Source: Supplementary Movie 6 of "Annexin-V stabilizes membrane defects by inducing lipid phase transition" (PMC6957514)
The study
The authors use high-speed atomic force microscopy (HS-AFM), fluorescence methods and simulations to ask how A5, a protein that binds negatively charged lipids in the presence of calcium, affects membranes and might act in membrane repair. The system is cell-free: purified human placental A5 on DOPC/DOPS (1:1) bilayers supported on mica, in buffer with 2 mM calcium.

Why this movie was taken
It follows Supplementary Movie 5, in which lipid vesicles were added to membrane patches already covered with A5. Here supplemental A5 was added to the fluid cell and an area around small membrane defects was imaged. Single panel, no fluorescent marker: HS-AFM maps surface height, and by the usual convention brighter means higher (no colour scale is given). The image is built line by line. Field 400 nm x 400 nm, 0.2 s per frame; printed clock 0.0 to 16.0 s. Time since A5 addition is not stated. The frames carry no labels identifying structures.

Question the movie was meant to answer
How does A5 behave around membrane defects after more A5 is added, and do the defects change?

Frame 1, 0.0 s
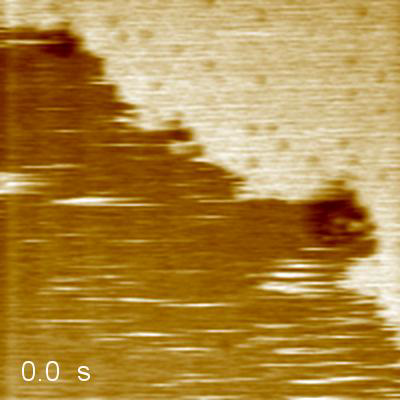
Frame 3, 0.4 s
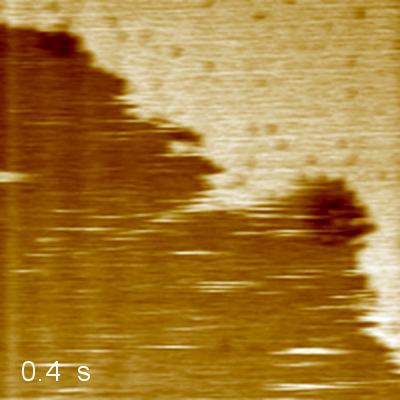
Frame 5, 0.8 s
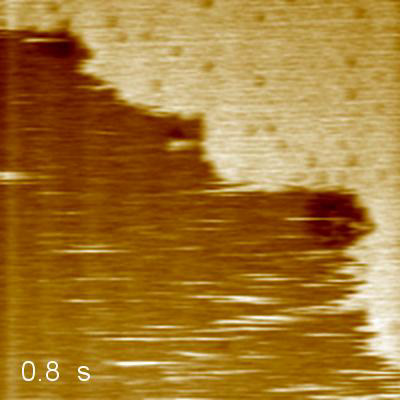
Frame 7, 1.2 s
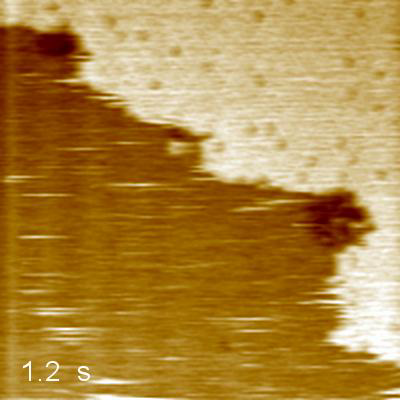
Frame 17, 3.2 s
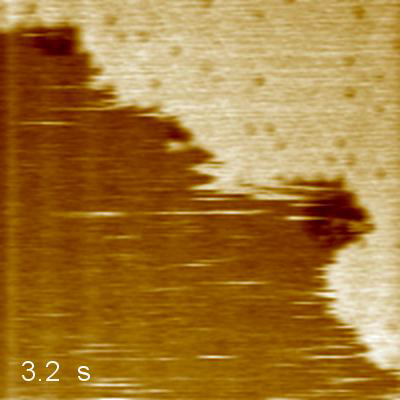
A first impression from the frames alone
The moving lattice front seems pinned at the membrane holes and swings between them. Seen: in most frames the front passes by the same three places (smaller defect, island with its low spot, larger defect), while the stretches between and beyond them swing by tens of nanometres. The larger hole sits at the re-entrant corner between two lattice fronts for 16 s, and the corridor on its open side never fills durably. Known: a front with line tension would normally fill a concave corner, and A5 needs lipid to bind. Inference: holes may act as pinning points for a fluctuating two-dimensional crystal edge, so defects would shape the lattice as much as the lattice affects defects.

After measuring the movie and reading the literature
Protein lattice edge moves least at membrane holes
In one 16-second movie, the edge of an annexin-V sheet on a lipid membrane jittered by tens of nanometres along most of its length but moved least at the three places where it met low spots in the membrane, two of them holes outlined by the authors; why it does so was not tested directly.

What is missing comes first. No hole was added or removed under a moving edge, no recording shows the sheet withdrawing past these holes, and rim adhesion was not measured. The cause is therefore untested, and the one model I ran went against the simplest barrier reading.

Annexin-V (A5) forms a flat crystalline sheet on phosphatidylserine-containing lipid. Here the sheet's edge runs past two membrane holes and a low spot beside a bright island. The first reader saw the edge stay near these places and swing between them.

That is present. I traced the edge in 81 of 81 frames. It moves least at 3 of 3 low spots: SD 6.5, 5.0 and 1.8 nm at the nearest margin points, against 11-13 nm between smaller hole and island and about 20 nm beyond the larger hole, part of which is slow advance. Shifting the spots along the margin gives p of about 0.01, from three sites in one movie. The smaller hole is the weakest case: directly above it the edge is sometimes 20 nm back, and the hole-free corridor (7-8 nm) is scarcely livelier.

Movie 1 has no holes and serves as control. One of 313 free margin points is as quiet as SD 5.5 nm. Where that sheet nears the end of its lipid patch, SD falls to 4.8 nm. Running out of lipid goes with a quiet edge there too, though the patch rim might also attract.

At the smaller hole and low spot the edge keeps to a forward limit in about 73 and 64 of 81 frames and otherwise retreats, as at a wall; at the larger hole it never retreats 10 nm. I favour a lipid-free barrier, at about 0.58.

Several results go against that. Neutral holes in a lattice-gas model quieten the edge too little (ratio 0.74 or more, against 0.37-0.40), and in one run the data lie between neutral and attractive rims; a second run fitted neither. In Movie 7 the lattice gap exceeds the dark core. Against strong pinning, both dissolving patches in Movie 5 leave their crack rims, and motion across spots shows no node signature. Weak adhesion stays open, at about 0.3.

The paper already reports that A5 rearranges round small defects, never bridges them and needs bilayer, and Fig. 7c shows the margin at both holes. The nearest paper opened is the source itself. What is left as new is the edge-motion measurement in this single movie, a modest and largely expected result.

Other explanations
1. Weak true pinning (rim adhesion or lowered edge energy). FOR: contact in about 64-81 of 81 frames; dips deeper than in the neutral model; attraction fits better; front between smaller hole and island runs at 44 deg, near their chord, not along a lattice row (rows inferred from FFT at about 57, 120, 178 deg). AGAINST: in a check attraction matched few sites too (0-32%; all three sites in 3% of replicates in one setting, otherwise 0); Movie 5 patch A keeps 43% near the crack at frame 164 with interior 100%, patch B 14% at frame 132 (near zone is also the periphery, 85 px for B, so this excludes only strong pinning); smaller hole left at times; Movie 7 gap; edge motion on the two sides of a spot is nearly uncorrelated at the island (0.05) but is -0.15 to -0.29 in the hole-free corridor, so no node signature. About 0.30.
2. Lattice facets or high-coordination corners fix the nodes: corridor front 169 deg lies near a row at 178, others do not. About 0.05.
3. Chance quiet points: 1 of 313 free points in Movie 1; p about 0.01 but from three sites. About 0.04.
4. Artefact (drift, scan lines, threshold sharpened by a dark hole): cannot explain all three; may lower SD at the larger hole. About 0.03.
Selection: the authors chose a field around defects, so the margin running through holes says little on whether holes position it.

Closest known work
Nearest, opened: PMC6957514 (source; passages, Methods, Figs 2 and 7). Same: same movie, A5 rearranges round defects and never bridges them, border kinetics in Movie 1. Left as new: the measurement that the edge moves least at 3 of 3 low spots in this one movie, with one-sided motion at two.
PMC6255864 (opened, passages): says A5 crystals surround a membrane defect and prevent expansion; no edge fluctuation near holes in the passages returned.
PMC9778525 (opened, passages): A5 N-terminus and crystal formation; nothing on holes in the passages returned.
Not opened, abstracts or listings only: PMC5696365 (annexin A4/A6 at free membrane edges, curvature and constriction), PMC13088367, PMC8217563, PMC10682239.
Obstacle arrest of a moving front is established general physics, recalled and not tested in the literature here. Eight searches of open papers found no report on A5 edge variance at holes; older closed papers on A5 crystals were not reachable.

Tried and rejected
Drift as cause (4-5 px; dips remain after correction). Ordinary free-edge behaviour (Movie 1). Cross-hole correlation as a node test: not diagnostic and gives no support to pinning. Facets as sole cause. Lattice-gas models: against a neutral barrier alone, attraction better in a check but poor; a check free SD was 19-38 nm, well above the data, and its first-gap read-out may count internal vacancies, so neither is decisive. Hole area: steady in Movie 7 (2415 to 2434 nm2); in Movie 6 the thresholded larger-hole area varies 1193-1910 px and depends on contrast, not used. First version of this report overstated the between-hole SD (the corridor is only 7-8 nm) and counted Movies 1 and 7 as repeats; both are corrected.

